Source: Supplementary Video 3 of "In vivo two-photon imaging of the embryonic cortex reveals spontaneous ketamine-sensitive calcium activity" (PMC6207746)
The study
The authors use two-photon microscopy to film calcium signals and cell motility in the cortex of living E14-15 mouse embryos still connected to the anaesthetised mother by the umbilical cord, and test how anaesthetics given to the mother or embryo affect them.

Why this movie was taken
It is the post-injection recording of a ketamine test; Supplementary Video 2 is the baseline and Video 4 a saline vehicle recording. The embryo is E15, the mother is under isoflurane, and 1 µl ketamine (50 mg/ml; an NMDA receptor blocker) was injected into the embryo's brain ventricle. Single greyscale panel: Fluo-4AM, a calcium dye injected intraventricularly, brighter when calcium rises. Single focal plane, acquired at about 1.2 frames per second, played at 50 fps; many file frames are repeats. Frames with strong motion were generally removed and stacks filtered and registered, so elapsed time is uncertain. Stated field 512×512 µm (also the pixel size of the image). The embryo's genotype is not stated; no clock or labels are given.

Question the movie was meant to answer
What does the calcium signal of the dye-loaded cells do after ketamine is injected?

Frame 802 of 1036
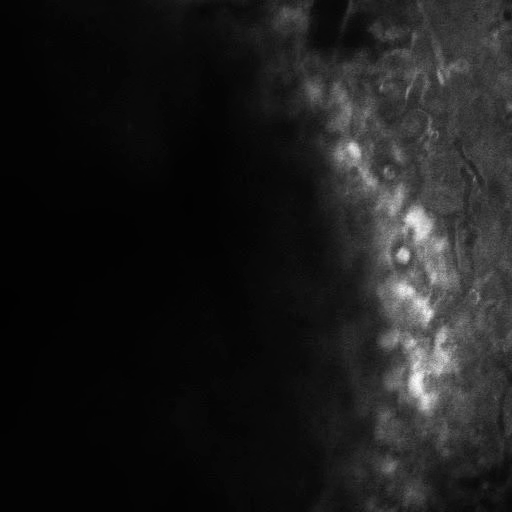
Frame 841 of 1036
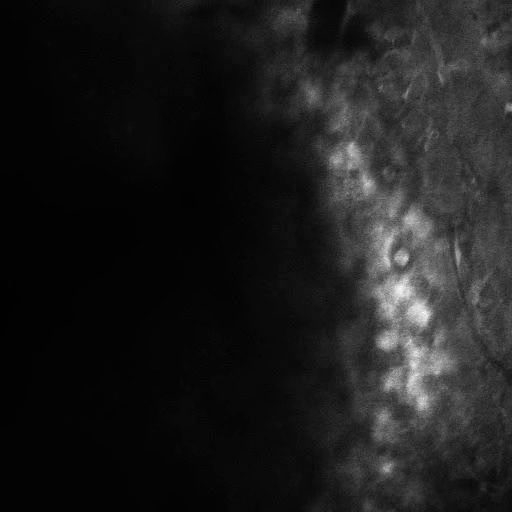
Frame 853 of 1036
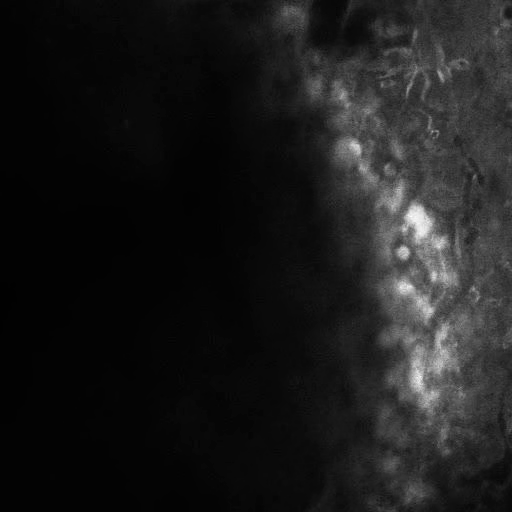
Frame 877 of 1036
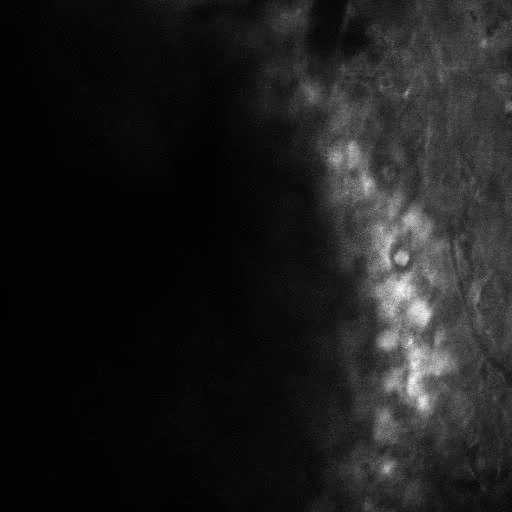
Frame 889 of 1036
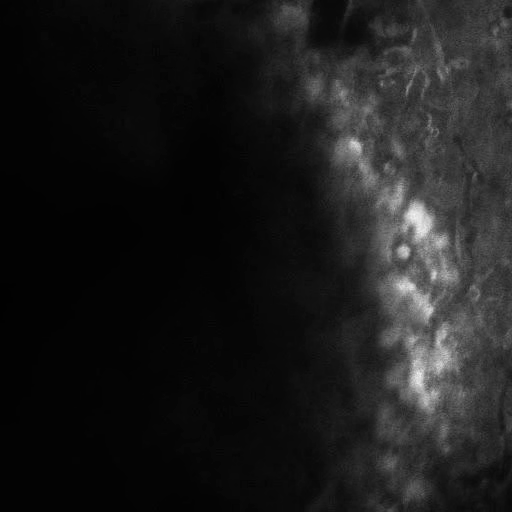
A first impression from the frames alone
Isolated calcium-like transient in a spindle cell along a capillary while the dye-loaded band stays quiet. Seen: the spindle is only a pale line at frame 802, strongly bright with tapered ends at 829, dimmer at 841, and a faint streak at 853-858. The earlier notes put the rise at nearly 70% over about 16 file frames, with return to its earlier level by about 869. The cortex visited the same planes many times without this brightening. No band cell rose with it. Established: ketamine blocks NMDA receptors, whereas adult pericytes can raise calcium through stores and Orai channels (PMC10164186). Inference: an endothelial cell or pericyte may keep signalling when the neuronal route is blocked, so the quiet would be selective to a cell type or pathway. A blood or immune cell lodging there remains possible.

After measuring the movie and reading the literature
One vessel-side cell still flashes after ketamine
In one film of one ketamine-treated mouse embryo's cortex, one thin cell beside a small blood vessel gave a single calcium-like flash while no large flash was detected in the dye-filled cells nearby; one event cannot show that vessel cells escape the drug.

What cannot be tested here comes first: there is no calcium-insensitive dye, cell marker, plasma tracer or pathway blocker, and no before/after rate for vessel cells. Cell identity, selective sparing and mechanism are therefore untested, and everything rests on one event in one cell in one film of one embryo.

The film asks what dye-loaded cortical cells do after ketamine; the authors' answer is that activity shuts down. The first reader noticed an exception, a thin cell beside a small vessel that flashed once. The flash is real. The cell is a faint line in the rest of the film. From frame 811 its lower body brightens; by 827 it is about 70% brighter, then decays with a time constant near 13 file frames. Frames at essentially the same depth show the same line without the flash. With local motion regressed out, the event stands at 38 noise units; the off-event frames used never exceed 3. It begins in the thick part and spreads into the upper process inside an outline that does not move. That is expected of a calcium transient in a resident cell, less so of a passing blood cell. Against this, the raw late plateau at 853-861 is partly motion, and the measuring region was drawn on the event itself.

The search found one site after ketamine and at least fourteen before. Planted events set the limit: in the band 9 of 12 were found at 40%, but 1 of 12 at 25%. The band is quiet for large events only.

Shape and position favour a vessel-associated cell, but an elongated marginal-zone neuron is possible, and the paper says mostly Reelin-positive marginal-zone cells load. Adult pericytes fire several times a minute; this cell fired once. Before ketamine, 2 of 12 inspected events in Video 2 lay at vessel walls, and the 12 had a median width of 21 file frames, like the 22 here. So the event resembles ordinary baseline activity, and one survivor cannot separate a spared cell class from the incomplete block the text calls a 'strong reduction'.

The paper does not report the event: Fig 5e covers the spot, but its six traces are band cells. It does describe pre-ketamine waves starting near vessels and suggests pericytes as triggers. Spontaneous calcium in adult mural cells is known. What remains new is a single vessel-side transient in embryonic cortex after ketamine: a clean but small lead, to be followed by comparing event rates of marked vascular cells before and after the drug.

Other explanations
(1) Focus or tissue motion: about 2%; against: depth-matched frames lack the brightening, z 38 after local regression, shifts mostly 0-2 px during the event; for: later plateau at 853-861 is partly motion. (2) Blood or immune cell passing or lodging: about 5%; against: graded rise over about 8-16 file frames on a pre-existing line, unchanged outline, smooth decay; smoothing could soften an abrupt arrival. (3) Elongated Cajal-Retzius or other marginal-zone neuron along the vessel: about 20%; for: the paper says loading is mainly in Reelin-positive marginal-zone cells; against: dim at rest and hugging the vessel edge. If true, the selectivity story fails. (4) Adult-type pericyte signalling specifically: weakened, because adult mural cells fire several times a minute with about 3 s events whereas this cell fired once in the whole film; an embryonic pericyte or an endothelial cell is not excluded. (5) Ketamine-evoked vascular calcium: about 5%; not separable, but vessel-side candidates exist before ketamine. (6) Laser-induced local event: a few per cent; the group evokes waves with high-power irradiation, here no neighbour follows. (7) Chance residual event without cell-type selectivity: not excluded, the default for its survival.

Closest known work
Nearest opened: PMC6207746 (source, opened): same movie; pre-ketamine waves near vessels and pericytes suggested as trigger; does not report this event or any vascular activity after ketamine. PMC4701926 (opened in passages): same preparation, laser-evoked, ATP-receptor-dependent waves under maternal ketamine/xylazine; evoked and neuron-focused. PMC8294852 (opened in passages): adult cortical mural cells have spontaneous soma and process signals under light isoflurane; adult reporter mice, several per minute, about 3 s each, unlike the single event here. Abstract only: PMC10164186 (adult mid-capillary pericyte calcium via Orai, IP3R, RyR; no ketamine in the abstract), PMC4720519 (zebrafish endothelial calcium oscillations in angiogenesis), PMC13171100 (meningeal macrophage calcium), PMC10455361 (Cajal-Retzius-related calcium). What is left as new: a single vessel-side transient in embryonic mouse cortex after intraventricular ketamine, not plotted or mentioned by the source.

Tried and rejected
Focus artefact: rejected for the main peak by depth-matched frames and control regression. Moving cell: not supported, brightening spreads within a fixed outline. Vessel constriction: no visible lumen change, by eye from one profile only. Absolute timing by matching Fig 5f dips to ROI traces: could not be matched reliably, dropped. Video 1: two bright-edge hits only, no use. Checks failed on script errors and were rerun as 8 and 12. An earlier flank search also ranked the spindle first, but its other hits were mostly band or edge motion. Not run, call budget spent: before/after rate of vessel-side events, vessel map of Video 4 events, ketamine Videos 6 and 8, planted transients at vessel cells.

